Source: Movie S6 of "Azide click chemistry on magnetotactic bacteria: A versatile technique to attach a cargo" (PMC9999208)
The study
The authors grow the magnetotactic bacterium Magnetospirillum gryphiswaldense (MSR-1) with a modified amino acid, 3-azido-D-alanine, meant to put azide (N3) groups on the cell surface. They test how this affects growth, shape and magnetic properties, and whether DBCO-carrying dyes or beads can be joined to the cells by copper-free click chemistry.

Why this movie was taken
It belongs to the tests with a large cargo. Azide-modified MSR-1 were mixed with Micromer-DBCO beads (nominal diameter 10 µm) for 1 h with shaking in the dark, then washed. The methods name a GFP strain for the bead experiments, but this is a single greyscale optical view with no fluorescence colour. The amino acid dose and the medium (PBS for imaging, growth medium for motility) are not stated for this movie. No applied magnetic field is mentioned for it. No clock or scale bar is printed, and the frame interval is not given.

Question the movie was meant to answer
How are the bacteria arranged relative to the bead, and does the bead move?

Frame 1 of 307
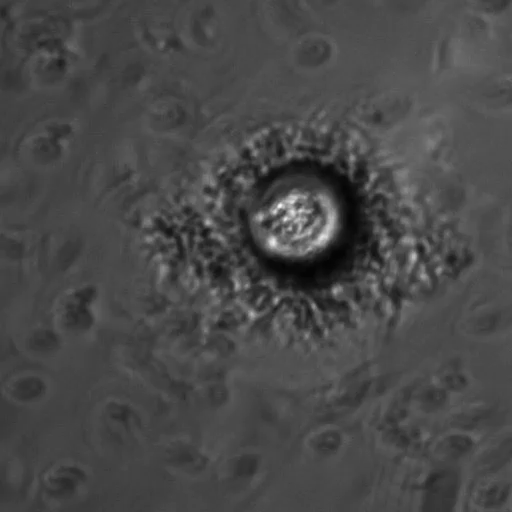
The system is a spiral, Gram-negative swimmer offered a cargo about two to three cell lengths across and far larger in volume. In other work, *M. gryphiswaldense* swims with a flagellum at each pole (PMC6414705), while a chain of membrane-bound magnetite crystals, the magnetosomes, acts as a compass needle that passively aligns the cell with a field. D-alanine is a building block of peptidoglycan, so the azido analogue probably enters the wall, where DBCO on the bead could bond to it covalently. Peptidoglycan lies beneath the outer membrane, however, so how well a bead-bound DBCO reaches it is uncertain. The movie tests how cells gather on the bead and whether their combined thrust moves it.

The cells already form a dense, uneven crowd around the bead. Slender, wavy bodies of roughly cell size pack its whole rim, with some on one side pointing outward as if held by one end. The crowd extends furthest on two opposite flanks, apparently deeper than one cell layer, so the outer cells cannot all be bonded to the bead; they may stick to each other or simply be gathering there. Blurred bodies farther out are probably unattached cells or small clumps. One frame cannot separate click bonds from nonspecific adhesion, or show whether the flagella are working.

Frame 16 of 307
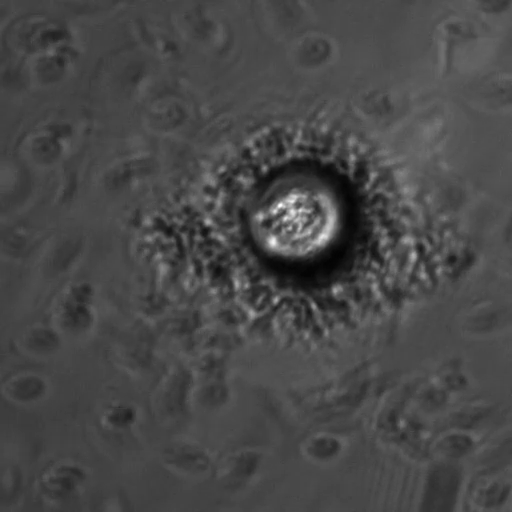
The bead and its crowd behave as one anchored mass while some bodies around them stay mobile. The bead does not measurably shift, and cells packed against its rim keep nearly the same arrangement, so most are held firmly, whether by click bonds, nonspecific adhesion or crowding. Only the outermost fringe changes slightly, as loosely held or single-point-tethered cells might.

Nearby, an elongated body reorients beside one flank, and a darker one appears at the crowd's margin, moves a short way outward and blurs. Swimming, Brownian motion or local flow could each do this, so active flagella are not shown.

If attached cells are swimming, their thrusts probably cancel because they point all around the bead; the bead may also be stuck to the glass, or the flagella may be idle. I earlier called the distant bodies unattached, but many keep their places, so some are probably stuck to a surface.

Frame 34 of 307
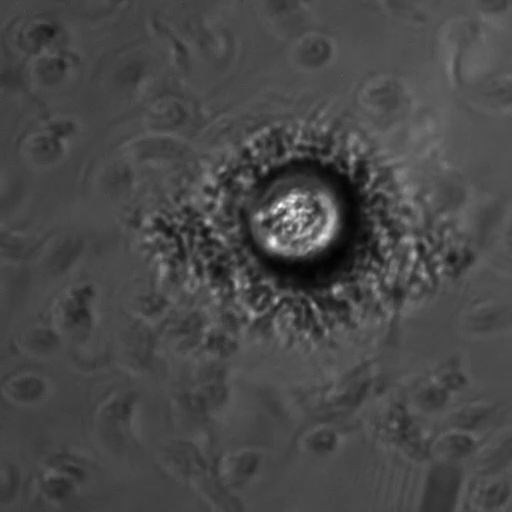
At least two cells outside the crowd are probably swimming, while the bead and the cells packed against it stay put. On the side of the crowd where loose bodies gather, a slender, wavy cell, roughly half a bead diameter long, comes into focus and then travels away from the bead, mostly along its own long axis, before blurring. Farther out, a second slender cell enters the field late in the interval and slides past a stationary cell, roughly along its own axis, covering more than half a bead diameter within about eight frames. The two run in different directions while the rounded bodies between them keep their places, so flow through the whole field cannot explain both. Travel along the axis is what polar flagella would produce. This is better evidence for active flagella than the brief movements I noted before, but the flagella themselves are not resolved.

If free cells can swim, a medium that stops all motility is unlikely to explain the still bead. Cancelled thrusts, bead adhesion to the glass, or attached cells that no longer swim remain possible.

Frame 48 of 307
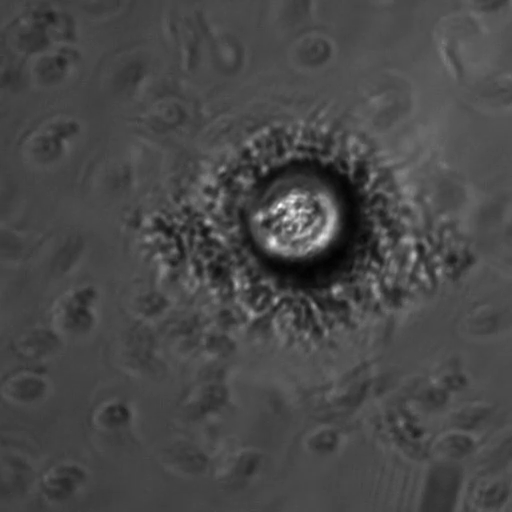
A free cell swims out of the field while another rocks at one site, and the bead and the crowd against its rim stay anchored with almost the same arrangement. The slender cell that entered far from the bead keeps its course, roughly along its own axis, and leaves the view after a path longer than the bead is wide. Stationary cells beside it do not shift, so it is the clearest swimmer so far.

Well outside the crowd, a cell alternates between a compact, dark form and a long, blurred, curved one, more than once in this interval, and ends compact at the same site. A cell fixed by one end may be swinging between tilted and nearly upright, when it is seen end-on. A mobile cell resting on one already stuck there could look similar. The swing could be powered by a flagellum or by Brownian motion.

Free cells thus swim and others rock in place without transmitting any visible net motion to the bead. The images still cannot distinguish cancelled thrust from a bead stuck to the glass.

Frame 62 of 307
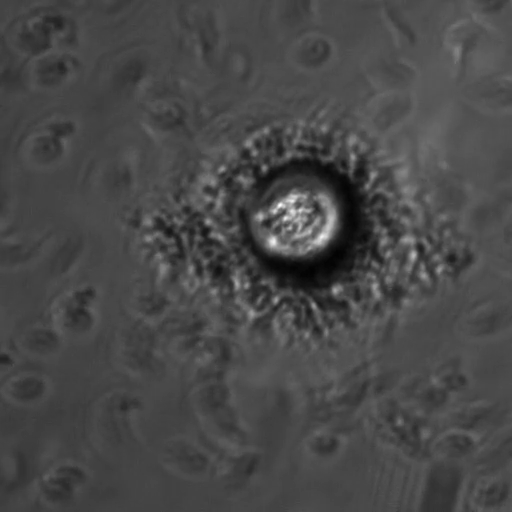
A tethered cell probably pivots here while the bead and its inner crowd stay still. Well outside the crowd, the compact, dark cell from my last note gradually blurs into a longer, curved form with only a small dark spot, remaining at nearly the same site. This return towards its earlier appearance favours a cell held at one end and tilting over rather than a passing cell uncovering a stuck one. Its slow change could be driven by Brownian motion as well as by a flagellum.

Nearer the crowd, a long, curved, out-of-focus body emerges beside an existing blur and lengthens away from the bead; it could be another cell tilting or one passing at a different depth. Farther away, a slender cell enters the field roughly along its own axis, consistent with swimming, though its visible path is short.

Mobility thus continues around the bead, but no net force visibly moves it. Cancelled thrust and adhesion to the glass remain indistinguishable.

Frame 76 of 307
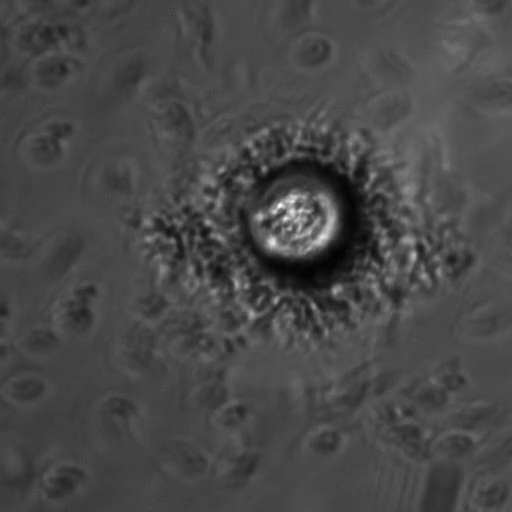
A slender cell swims up to the crowd's edge, while cells nearer the bead keep tilting or changing depth without leaving their places. The swimmer is the cell that entered at the end of the last interval: it advances mostly along its own axis by nearly a bead diameter within about ten frames, passes between stationary cells and fades at the outer fringe. It loses contrast there, so whether it sticks, turns or passes below the focus cannot be seen.

The long, curved, blurred body that I could not assign before fades, and a compact, dark form then appears within the same stretch and stays there. A tethered cell swinging towards upright would look like this, although one cell leaving as another comes into focus remains possible. The earlier pivoting cell, farther out, also regains a more compact form at its old site. Repeated swings in both directions fit either Brownian wobble or a flagellum.

At the edge of the crowd, small dark spots sharpen late, perhaps turns of a spiral cell entering focus; this does not show a new attachment. The bead and its inner cells remain fixed.

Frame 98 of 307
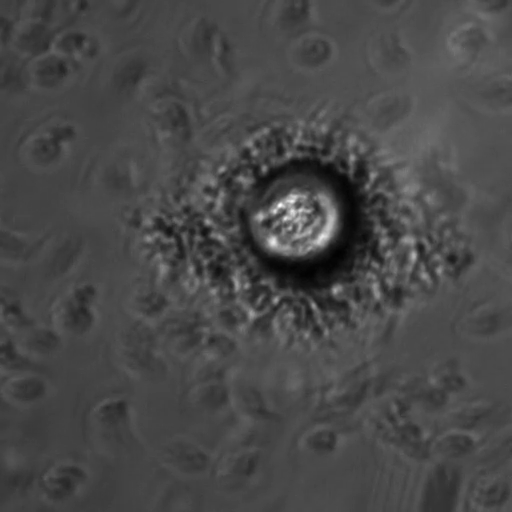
The cell that stood compact and dark near the crowd probably tilts back down, which supports my tether reading but does not prove it. It gives way early to a long, curved body at nearly the same site. That body then blurs and turns until it slopes steeply, ending up displaced by less than a cell length. A cell held at one end, with its free end sweeping round, would do this; a detached cell drifting through the focus remains possible. Turning as well as tilting suits a flagellum rotating against a fixed point, but Brownian motion could also produce one sweep.

Elsewhere, a smeared body far from the bead becomes compact and rounded, as another cell swinging upright might, and the small dark spots at the crowd's edge blur again, so they mark a focus change rather than lasting attachment.

The bead and its innermost cells still keep their places. These movements are thus those of individual cells, with no sign of coordinated pulling on the cargo.

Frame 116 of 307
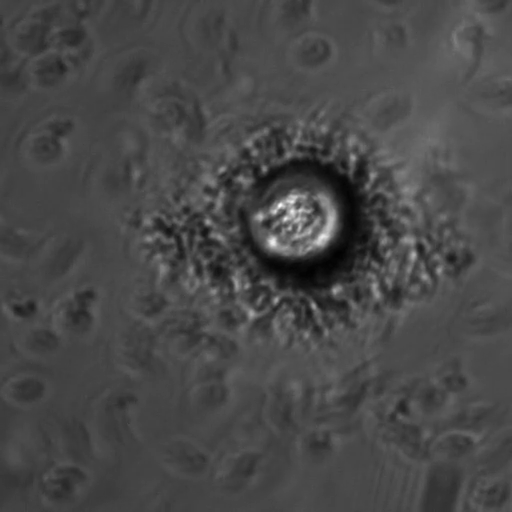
The loose cell near the crowd is probably drifting and turning freely, so my tether reading for it now looks weaker. Its wavy body swings from a steep slope to lying nearly crosswise, slides sideways alongside the crowd while holding that pose, then blurs and steepens again. A fixed end should keep returning it to one site, but its displacement adds to the earlier shift. The motion is partly rotational, so Brownian drift fits at least as well as swimming.

Farther from the bead, another cell is more clearly in transit. A dark, slender body appears beside a stationary, rounded cell, slips past it and travels on as a blurred form by more than half a bead diameter, mostly along its own axis. Its neighbours do not move, so it probably swims slightly out of focus.

Other cells still pivot in place. One, well away from the bead, is compact and dark early and then opens into a curved blur at its old site, while another at the field's far edge changes from a rounded blur into a slender body late on. The bead and its innermost cells again keep their arrangement, with no visible transport of the cargo.

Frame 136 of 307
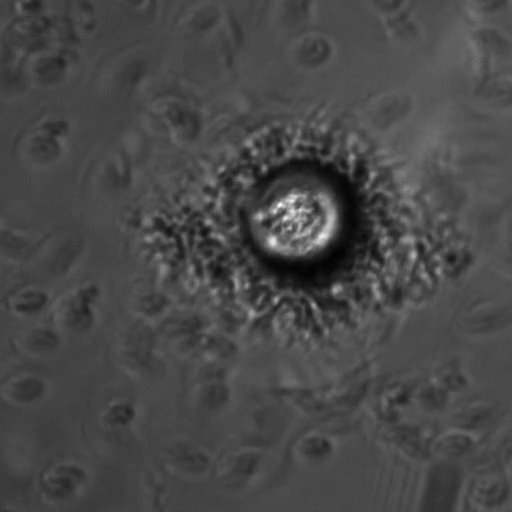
Separate cells are tipping independently around a cargo that stays still, while a mobile cell leaves the field. One cell well outside the crowd shortens early from a faint, curved body to a compact, dark one and stays mostly compact, while another farther out goes the opposite way, opening into a longer oval at its own site. A shift in focus would not readily produce such opposite changes while the bead looks the same, so these cells are probably each held at one point and swinging up or down. Brownian wobble or a flagellum could drive either swing.

The blurred cell that had slipped past a stationary neighbour keeps going, bends round a stuck cell and passes out of view. Its continued progress fits swimming better than diffusion.

Beside the crowd, where I last followed the drifting cell, a compact, dark body comes into focus and fades, and a thin, nearly crosswise body then appears slightly closer to the bead. This may be one loose cell turning and changing depth, or two cells passing in succession.

The bead and its inner cells keep their arrangement, so there is still no sign of net thrust or of cells detaching.

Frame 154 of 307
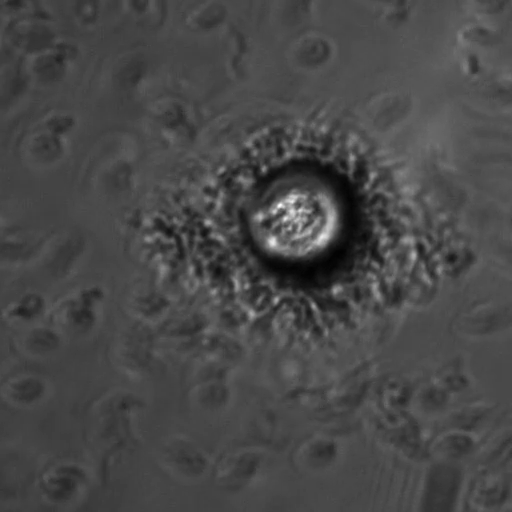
A mobile cell reaches one that I have treated as tethered, well outside the crowd, and the two can be told apart. A slender, wavy body comes into view far from the bead, shortens and sharpens, lengthens again and moves up to the compact, dark cell, lying partly across it by the end. The compact cell keeps its site throughout, so the long, steep shape seen there is at least partly the visitor rather than one cell tipping over. The visitor's repeated changes of pose while it advances suggest a swimmer that turns often, although drift is not excluded.

Just outside the crowd, the thin, nearly crosswise body fades early into a rounded blur. A curved, slender body then sharpens beside that blur and settles crosswise again close to its first site, as a cell dipping out of focus around a fixed end would, so this cell may be tethered after all. A second cell passing through remains possible. At the far edge, a long, curved cell shortens into a small, dark form that persists, probably by swinging upright.

The bead and its inner cells remain fixed.

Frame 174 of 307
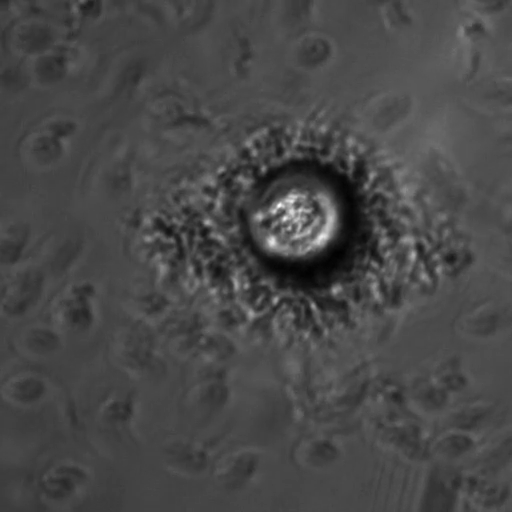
A cell held at one point pivots clearly beside a cargo that does not move. On the flank of the crowd opposite the site I have been following, a slender cell turns from a steep slope to nearly crosswise in the first half of the interval, then holds that pose. The blurred body at its inner end barely shifts, as expected if the cell is anchored there, perhaps to a neighbour.

Farther out, the mobile cell that lay across the compact one moves off again, by about half a bead diameter, towards a rounded, stationary cell. It keeps changing between compact and wavy as it goes, and the cell it had covered is left behind, compact and dark at its old site. Such a stop, turn and departure fits a swimmer that reverses often more than a permanent tether.

At the site I have been following, the crosswise cell blurs and a steep, wavy body appears in almost the same place. This repeated return favours a tether over drift, although a second cell remains possible. The small, dark cell at the far edge opens late into a longer form.

A swing followed by a pause fits Brownian motion or an intermittent flagellum. The bead and its inner cells stay fixed, so no net thrust is visible.

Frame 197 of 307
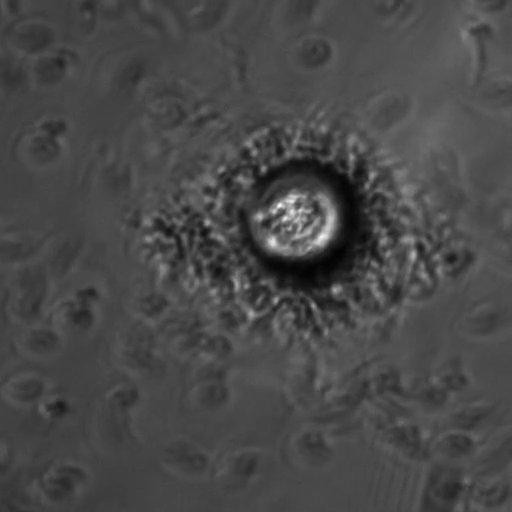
A slender cell well outside the crowd is almost certainly driven by its flagella, because it turns steadily in one direction. It is the mobile cell that arrived earlier. Its body passes through steep, slanted and crosswise poses in the same order again and again, making a little more than one full turn over the interval, with a half turn about every eight or nine frames. Its midpoint wanders by only about 2 µm, and it ends compact and dark, as if seen end-on. Brownian motion would turn the body back and forth, and its neighbours do not turn with it, so neither thermal jostling nor a shared rotating flow explains this. The cell may be briefly held by one end or flagellum, or circling close to the glass.

Beside the crowd, the steep, wavy cell shortens into a small, dark form nearer the bead, turns crosswise, fades, and finally gives way to a steep body near its old site. This return again favours a tether, though two cells could alternate. The crosswise cell on the opposite flank changes slope and loses its sharp outline, so its pause was temporary.

The bead and its inner cells keep their places, so even a cell with working flagella nearby produces no visible towing.

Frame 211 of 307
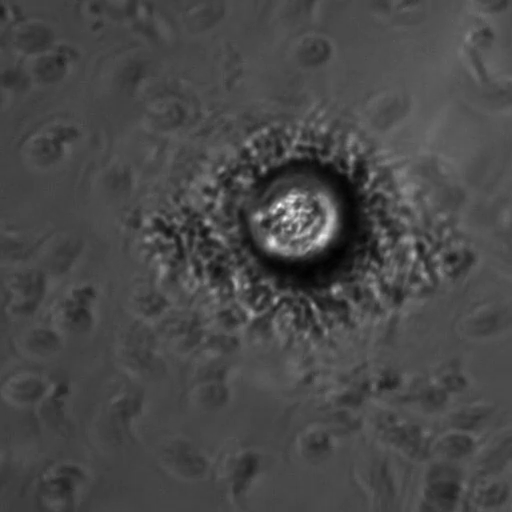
The slender cell well outside the crowd keeps turning the same way, so its flagella are probably still working. Its compact, dark body opens into a long form, rotates through steep to nearly crosswise by more than a quarter turn, becomes compact and dark again, and then starts to open once more. Its midpoint shifts by up to about 2 µm as it turns, so it is loosely held or circling near the glass rather than fixed rigidly. A steady sense of rotation is hard to get from Brownian motion.

Late on, another slender cell enters the field on the same side and heads towards the bead, along its own axis, crossing a stationary cell so that the two briefly look like one longer, darker body. This is probably a swimmer.

Beside the crowd, the steep body blurs, briefly regains its shape and then shortens to a small remnant at its site. A short distance away, a dark, crosswise body sharpens and stays, probably a neighbour tipping into focus, though a loose cell may have moved there.

The bead and its inner cells keep their arrangement, so these movements still transmit no visible net thrust.

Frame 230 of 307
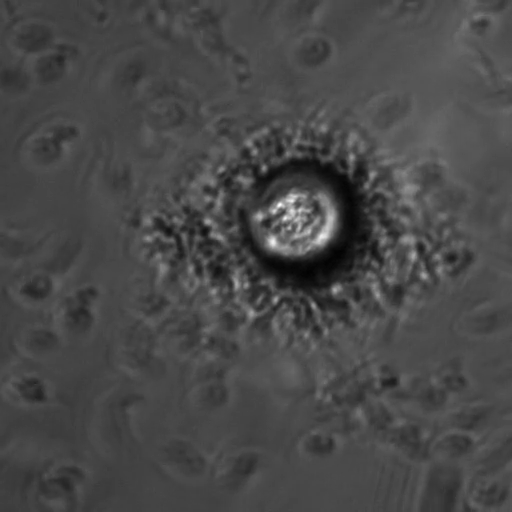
A slender cell swims towards the bead and is lost just short of its coat. It leaves the stationary cell it had crossed, stretches out along its own line of travel and covers about half a bead diameter in only a few frames, then fades in the gap before the crowd. The cell it passed is left broad and pale at its own site. Such fast, straight, axial travel is hard to explain without flagella, but its fading could be a change of depth, so it shows no attachment.

On the side of the crowd where loose bodies gather, a dark, crosswise cell stays at its site and late on shortens into a compact form, which supports a cell held at one end and swinging towards upright. Beside it, a second dark body sharpens midway and soon fades. Farther out, the cell that was turning steadily moves onto a neighbouring rounded cell and keeps changing pose there, and another blurred cell becomes compact and dark and stays so.

On the opposite side of the bead, a long, wavy body comes into view late and extends to a compact cell that is already there. It may be a swimmer reaching a stuck cell. No net thrust on the bead is visible.

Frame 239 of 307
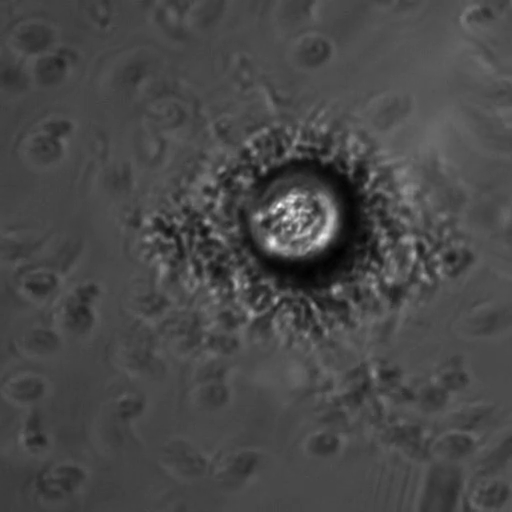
A long, wavy body on the far side of the bead from the loose clump probably swims towards the crowd. Having reached a compact, stationary cell, it passes over it and emerges on the bead's side, mostly along its own axis, advancing by more than half a bead diameter until its leading end nears the outer fringe. The compact cell reappears behind it at its old site, so two separate cells account for the earlier chain-like shape. Nearby rounded cells keep their places, so flow through the whole field is unlikely. The swimmer has not visibly attached.

Well outside the crowd, the mobile cell that had settled over a rounded, stationary one leaves it. It lies nearly crosswise beside that neighbour, then moves off by about a cell length and ends compact and steep, while the neighbour stays where it was. A cell that had turned steadily near one place can therefore come free again, so any hold on it was temporary. Another nearby cell alternates between compact and curved at its site, which still fits a pivot.

The bead and its inner cells stay fixed.

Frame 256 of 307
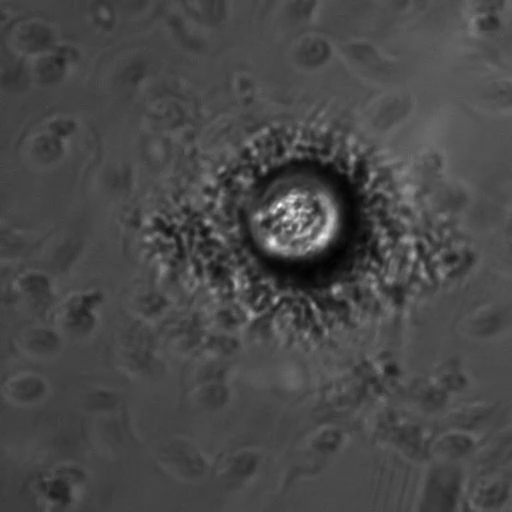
Several free cells swim past the cargo in this interval, and a cell at the crowd's outer fringe probably swings while one end stays held. A wavy cell enters on the side away from the loose clump and runs alongside the coat, roughly along its own axis, for about a bead diameter, up to a stationary, rounded cell. Another approaches the loose clump from farther out. Neither visibly attaches to the bead.

The fringe cell's faint, slender body points outward at a slant, darkens, then turns more directly away from the bead, with its inner end staying near the fringe. Attachment to neighbours rather than to the bead seems likely at this distance; the sweep fits Brownian motion or a flagellum.

On the opposite side, the swimmer that had neared the crowd fades at the fringe early, without showing whether it stuck. Well outside the crowd, the dark cell that had long rocked at one site begins to slide away, leaving a pale, flat body behind. Two cells were therefore probably present there, and the dark one was only loosely held. The mobile cell that left its rounded neighbour comes to rest over another stuck cell.

The bead and inner cells stay fixed.

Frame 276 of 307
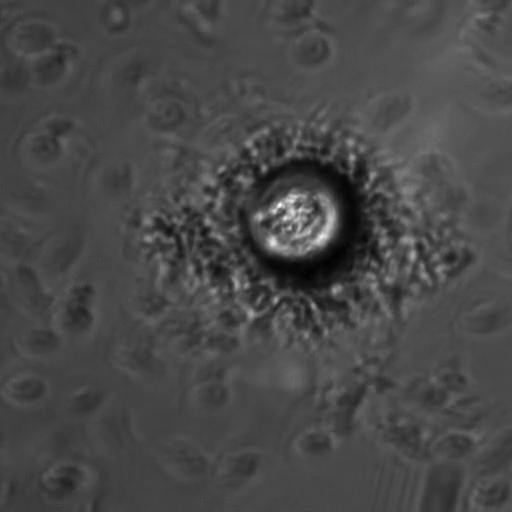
Free cells keep arriving at stuck ones, while the bead and inner cells stay fixed. Near the loose clump, a slender cell reaches a rounded, stationary cell, passes it and goes on, mostly along its own axis, until it is lost among the clump. On the bead's opposite side, the wavy cell that had run alongside the coat stops at another rounded cell and sweeps around its flank before fading; a dark, second cell then appears on the other flank. Contact with a stuck cell thus seems to slow or turn some swimmers, which may be how loose clumps grow, though no lasting capture is seen.

The slender fringe cell facing the clump darkens, pointing outward with its inner end at the fringe, then fades and returns only faintly, as a held cell dipping out of focus would. In the clump, cells that are compact and dark early on spread into a blur, and late on a long, dark body slides out of it, pointing away from the bead, probably a cell leaving.

The dark cell that slid from its old site rests beside a rounded neighbour, then starts back. None of this visibly pulls the cargo.

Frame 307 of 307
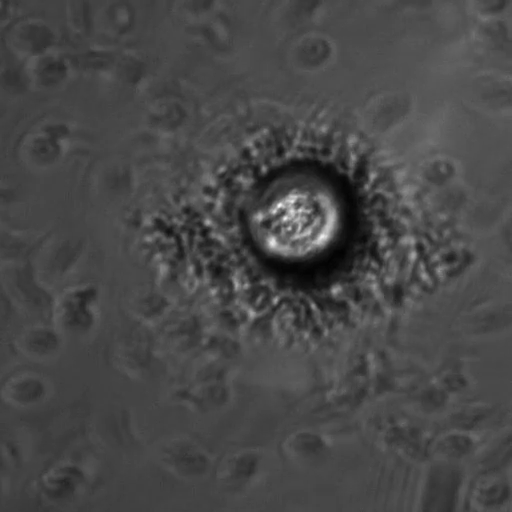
Free cells still swim and held cells still tip to the end, without moving the bead. A slender cell appears at the tip of one thick flank of the crowd and moves away, mostly along its own axis, by about a bead diameter. It may have come loose from the coat or passed beneath it. The long body that slid out of the loose clump also moves farther from the bead and is lost, so it was probably a departing cell.

The slender fringe cell facing the clump comes back into view, straight and then curved and slanted, with its inner end still at the fringe, before fading again. Its repeated return favours a held cell over passing ones. The dark cell that had slid away drifts back almost to its old site. Brownian motion or a flagellum could drive these last two.

Across the movie, cells coat the whole visible rim, several layers deep in places, yet the bead moves by less than about 0.1 µm. Attachment is clear, but its chemistry is not. Cells with working flagella are present, so adhesion of the bead to the glass is the likeliest reason it is not towed; thrusts cancelling around the rim may add to this.

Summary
*M. gryphiswaldense* is a spiral swimmer, known to carry a flagellum at each pole (PMC6414705). Here its cells coat a DBCO bead, probably held by click bonds, nonspecific adhesion or both. From frame 1, cells pack the whole visible rim, several layers deep on two opposite flanks, where outer cells are probably held by neighbours. Bead and inner cells keep nearly the same arrangement to frame 307.

Motion is confined to individual cells, and some of it is clearly swimming. Slender cells cross the field along their own axes while neighbours stay put, for example around frames 26 to 40, 58 to 74, 209 to 215, 226 to 240 and 239 to 256, covering up to a bead diameter or more. From about frame 174 to 208 one cell turns steadily in one direction, which Brownian motion would not give; it later moves off. Other cells, in the fringe and farther out, tip or sweep about nearly fixed sites, powered by flagella or Brownian motion. One dark cell that had rocked in place slides away after about frame 249 and drifts back. Real durations are unknown because no frame interval is given.

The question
The movie answers most of the question. Cells surround the bead's entire visible rim as a dense, uneven coat, deepest on two opposite flanks, with some outer cells pointing outward (frames 1, 62, 154, 230 and 307). A single optical view cannot show whether the coat covers the whole sphere. The bead moves by less than about 0.1 µm, taking it as 10 µm wide, and the coat does not measurably turn.

The likeliest reason is that the bead sticks to the glass. Swimmers advance about 1 µm per frame; at the 30 to 50 µm/s reported for this strain (PMC6817740), the movie would last several seconds, long enough for a free bead to diffuse visibly. Cancelled thrust alone would not suppress that. In the companion movie of what appears to be the same bead, under a 3 mT rotating field, bead and coat shift abruptly by about 0.4 to 0.5 µm while cells on the glass stay, so the hold has some give. Click chemistry is not shown to hold the cells, because there is no azide-free or DBCO-free control here.

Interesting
First, the coat is thickest on two opposite flanks. It keeps that outline in the rotating-field movie, so the flanks are stuck masses rather than cells held in place by a stray field. A field might still have shaped them while they formed, or clumps might have attached by chance. Loading many beads in zero field and in fixed fields would test this.

Second, several cells seem held at one end, both in the fringe and outside the crowd. In the rotating-field movie many cells at fixed sites turn in step with the field, which supports single-point or loose holds. MSR-1 cells in a microchannel have been seen rotating about one end, probably stuck by a flagellum (PMC6817740). Yet two cells here leave their sites, so some holds are temporary. Flagellum-less mutants and azide-free cells would separate a sticky flagellum from uneven azide on the wall.

Third, swimmers reach the coat's fringe or stop at stuck cells, yet I saw no clear lasting attachment to the bead, and one cell moves away from a flank of the coat late on. The accessible surface may be full, or these cells may carry too little reachable azide. This is tentative. Adding fresh beads to the unattached cells, then measuring their azide label, would test it.

